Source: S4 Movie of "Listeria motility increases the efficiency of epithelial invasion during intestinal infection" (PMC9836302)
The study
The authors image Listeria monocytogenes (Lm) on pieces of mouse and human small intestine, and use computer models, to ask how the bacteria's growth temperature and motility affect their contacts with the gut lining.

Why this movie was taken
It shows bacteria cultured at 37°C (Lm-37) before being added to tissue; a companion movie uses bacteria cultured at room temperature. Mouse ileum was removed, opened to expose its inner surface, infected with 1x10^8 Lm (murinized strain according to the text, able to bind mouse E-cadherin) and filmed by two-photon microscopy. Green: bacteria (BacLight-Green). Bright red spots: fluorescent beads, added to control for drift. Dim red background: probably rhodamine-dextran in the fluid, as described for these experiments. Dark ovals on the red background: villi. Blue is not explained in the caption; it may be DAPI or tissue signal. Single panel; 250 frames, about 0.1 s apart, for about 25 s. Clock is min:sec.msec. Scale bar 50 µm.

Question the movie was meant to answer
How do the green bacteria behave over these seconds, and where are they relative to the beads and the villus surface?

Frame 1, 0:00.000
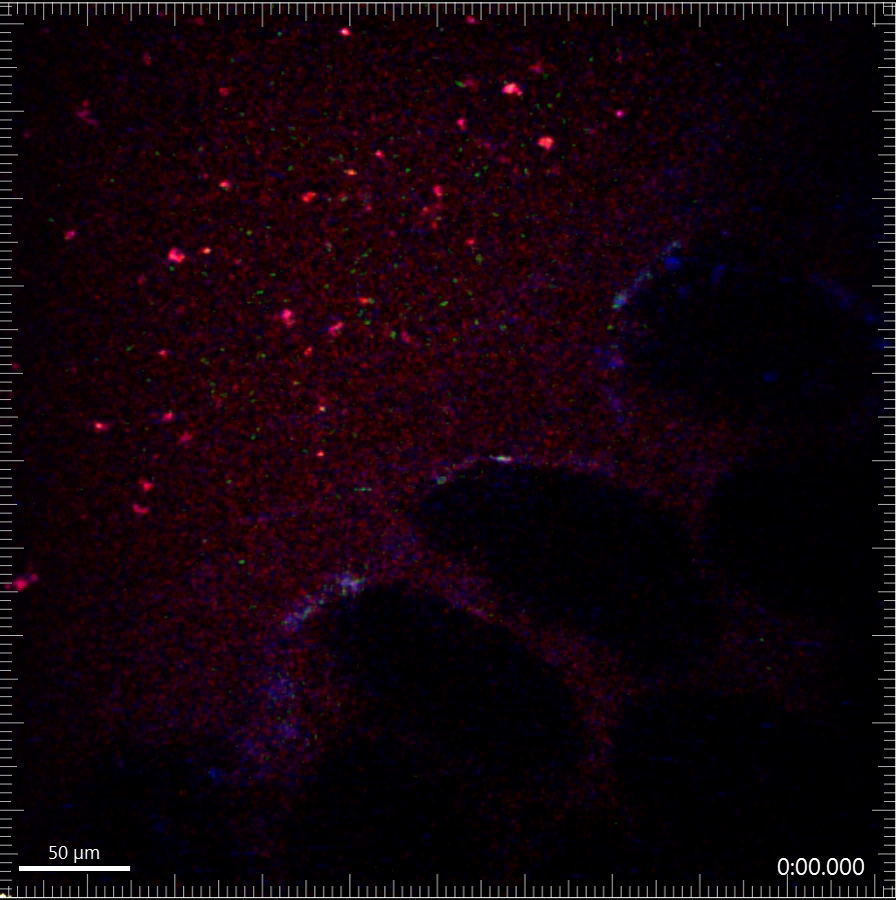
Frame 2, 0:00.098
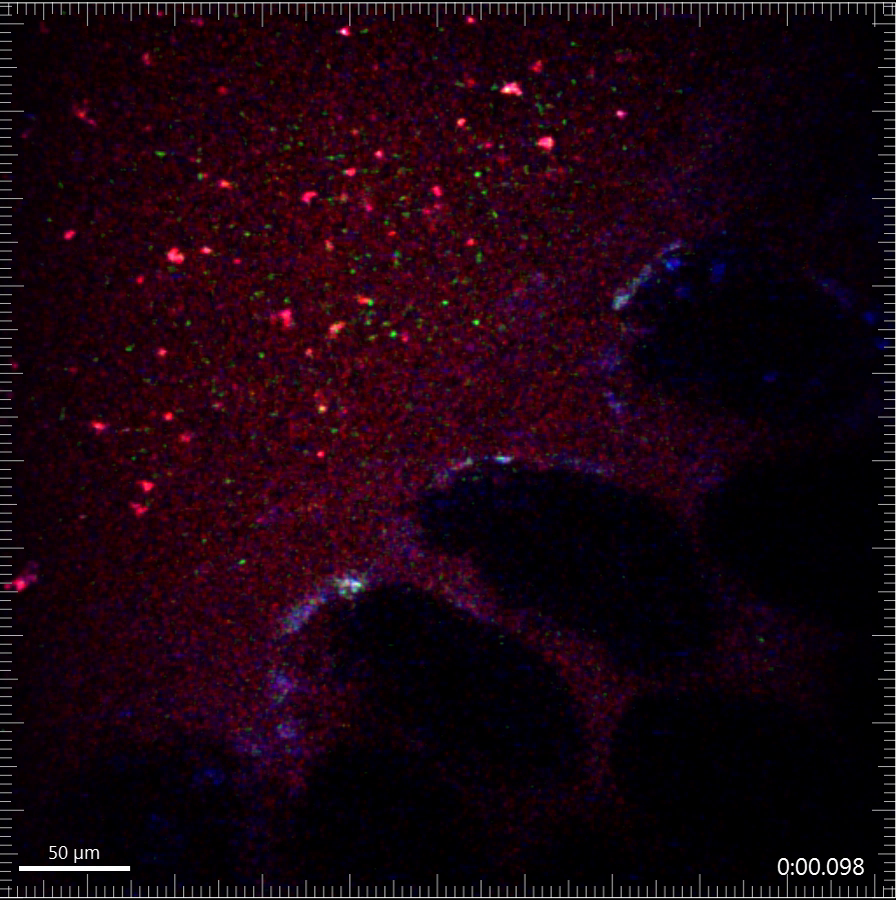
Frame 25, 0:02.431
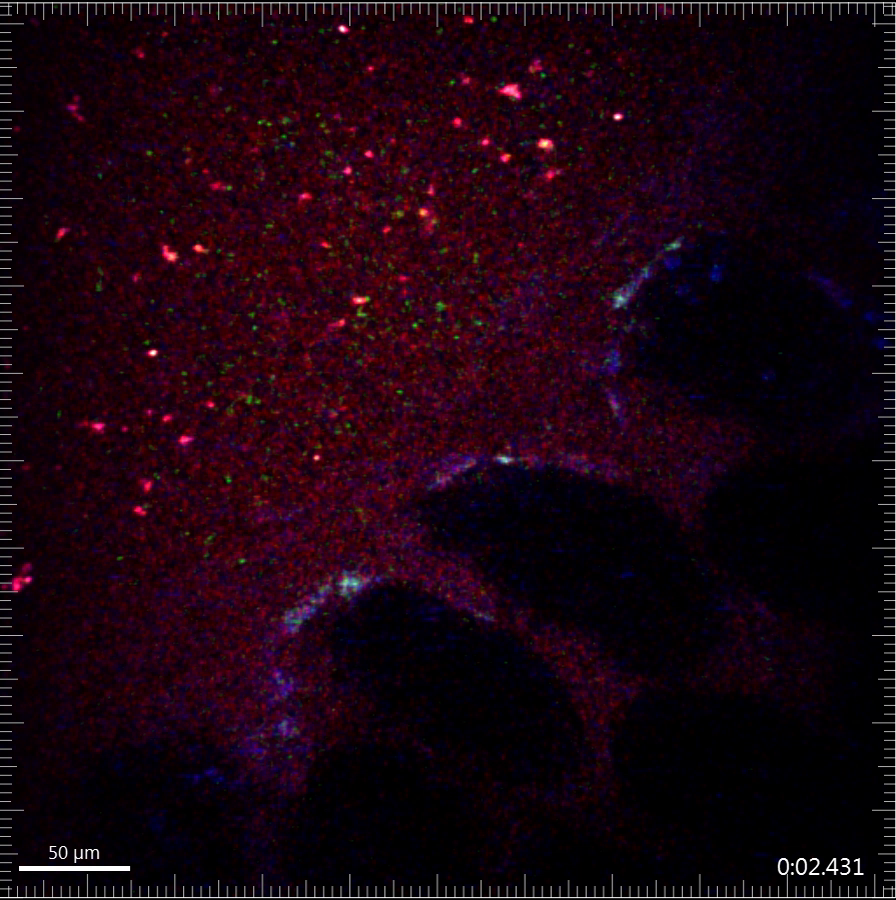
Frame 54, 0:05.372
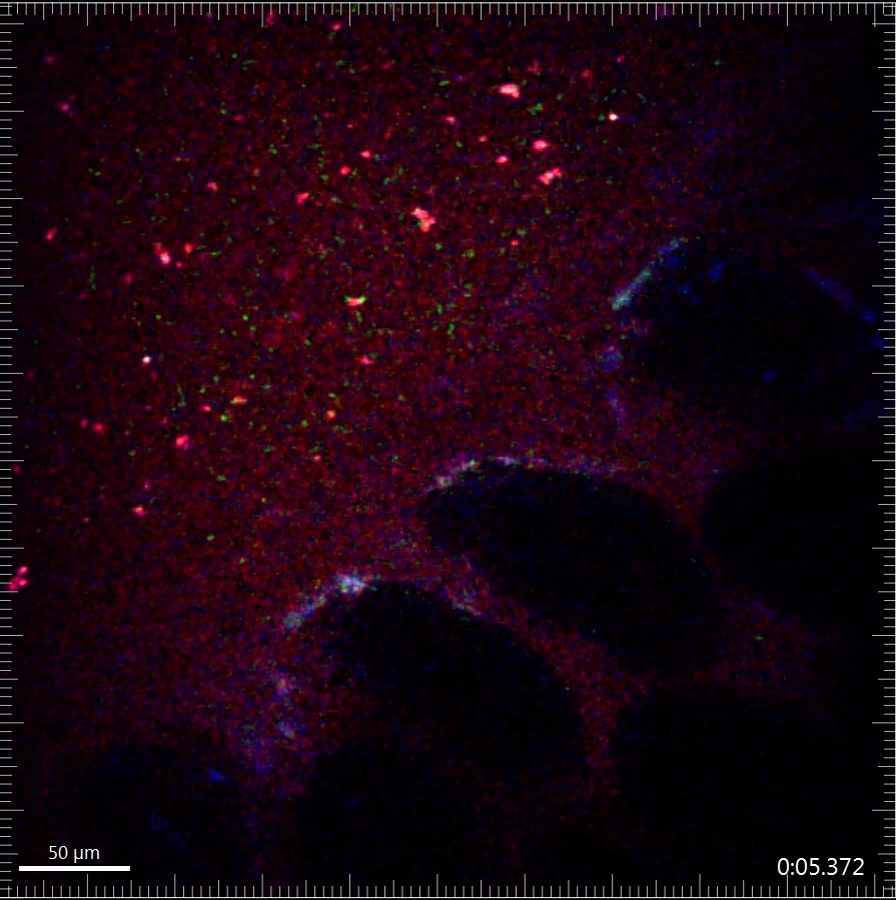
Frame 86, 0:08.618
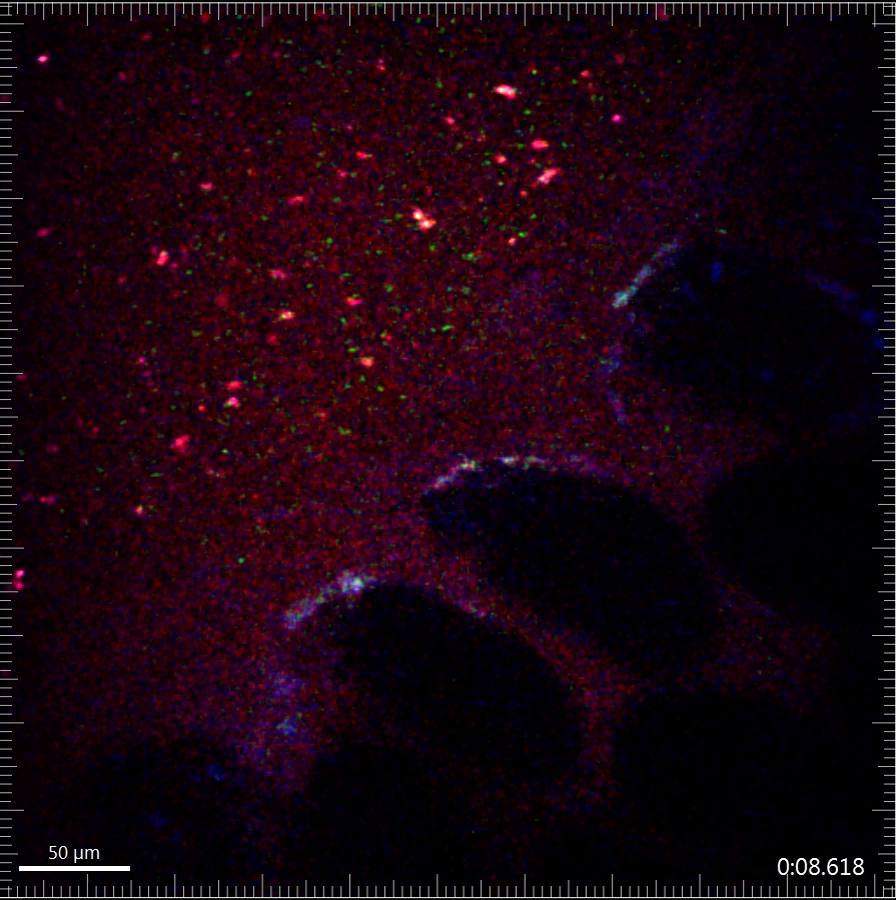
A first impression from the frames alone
A fluid-filled layer next to the villi holds no beads and few bacteria. Seen: dextran signal continues to the villus edges, but beads stop short and bacterial specks thin out before the tissue. The zone lasts 25 s. It crosses the middle of the field, so dimming at the field edges does not easily explain it. Inference: mucus may admit dextran but slow micrometre-sized particles. Other options are a particle-free layer left by short mixing time, or fluid leaving the tissue. A layer like this could set delivery to the epithelium more than motility does.

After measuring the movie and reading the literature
Beads and non-motile Listeria stop before the villi
In this one mouse field none of 159 bead tracks and 26 of 763 bacterial tracks lay behind a still, faintly glowing sheet about 40 µm from the villi, though the small dye passed freely; the paper already describes beads and these bacteria collecting on top of mucus 10-40 µm above the gut surface.

Two limits come first. No file here carries a mucin stain or mucus removal, so the cause cannot be tested. And a flow test that I first read as showing a solid layer did not survive checking.

The first reader's observation is right for this field. Behind a static blue sheet about 40 µm from the villi lay none of 159 bead tracks and 26 of 763 bacterial tracks; by area, the far cloud would predict about 52 and 220. Dextran is flat across the zone. The gap lasts 25 s, and particles copied into it are recovered 99% of the time, so it is not dimness. Bacteria are thinned about tenfold, not absent.

The sheet appears only when the blue channel is averaged over time: wisps and rounded bodies strung across the villus tips. An automatic route given only its two ends finds nearly the same path and the same bead count. It does not move. Bacteria lie closer to it than beads.

The particle cloud drifts and slows towards the villi. A straight-line fit reaches zero speed at the sheet, but a curved profile that stops at the epithelium fits as well, and fits using only nearby tracks are unconstrained. I therefore withdraw the claim that flow stops at the sheet.

My best explanation, at about 70%, is a mucus gel that passes dextran and holds back most beads and non-motile bacteria. Seen: the exclusion and the sheet. Inferred: that it is mucus and that it is the cause. Several results count against a broad claim. In human movies S6 and S7 beads lie within 5-40 µm of the tissue. In S6, non-motile bacteria show a gap on one flank of two, with no sheet there. Particle jitter does not show trapping. Mouse ileal mucus was reported penetrable to 2 µm beads in 30 min. Motile bacteria show no gap in S5 or S7, but fields and depths are unmatched. Slow mixing (12%), outflow (8%) and geometry (8%) remain. The suggestion that the layer matters more than motility is untested.

The main point is in the source paper: Lm-37 collects on top of mucus, 10-40 µm above the epithelium, with the red beads, shown in Figs 2B-D and 3D,F. S3 and S4 Figs add nothing on the band. Pig work describes distinct tip mucus with shed-cell DNA. What remains new is the measured profile and one sheet in one field.

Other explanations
1) Short mixing or settling time in ordinary fluid, about 12%. For: 25 s cannot show long-term filling; time since addition not given for this clip; near-epithelium no-slip is not excluded by the flow profile. Against: particle edge follows a static sheet rather than each villus contour; S6 gap is sharp but patchy.
2) Fluid or swelling gel leaving the tissue, about 8%. For: cloud velocity has a component away from the villi that grows from about 0.1 to 1.2 µm/s. Against: blue texture in the gap does not shift over 60 frames, and drift is near zero on the sheet. Earlier outflow is not excluded.
3) Geometry, such as a villus shoulder sloping out of plane or a differently deep particle layer, about 8%. For: lateral distance in a single plane; gap absent in other fields. Against: dextran does not fall in the gap and villus edges are sharp.
4) Lost detection, under 1%: injected particles recovered at 99% in the gap.

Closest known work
Nearest: PMC9836302 (the source, opened): same exclusion, same mucus reading, similar distance. What is left as new is only the numbers and the static blue sheet in one field. PMC3865249 (opened): mouse ileal Peyer's-patch explants; charcoal rests on mucus well above the epithelium, but 0.5-2 µm beads penetrate in 30 min; same tissue and bead size, opposite conclusion at longer times. PMC6879640 (opened): pig jejunum, 0.5 µm beads, distinct mucus over villus tips with DNA likely from shed enterocytes; other species, smaller beads, no bacteria. PMC11948581 (opened): mouse explants, E. coli distance to the brush border, MUC17 glycocalyx. Furter 2019 (Salmonella explants, cited by the authors) was not found in my searches and not opened.

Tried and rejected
- Displaced no-slip plane (claimed in my first version): withdrawn as evidence. Intercept at the sheet holds over 5-120 µm with block bootstrap (-1.5 µm, 95% -14 to 11), but the near fit (5-50 µm) is unconstrained (-19 µm, -172 to 7). A curved profile with no-slip at the villus edge fits equally well (MSE difference 0.0019, 95% -0.0025 to 0.0067); even the linear model only weakly favours the sheet (0.0057, -0.0001 to 0.0122).
- Drift behind the sheet: vx +0.28±0.15 µm/s, 13 tracks, opposite sign and noisy; does not prove a motionless gel.
- Zero-speed distance from the villus edge: 34-58 µm depending on component and range.
- MSD as proof of caging: near noise (static features 0.5-0.9 µm2) and near free diffusion.
- Blue sheet in S6: not found.
- S5 bead profile: too few beads. S9: too sparse. S1: no tissue, not tracked.

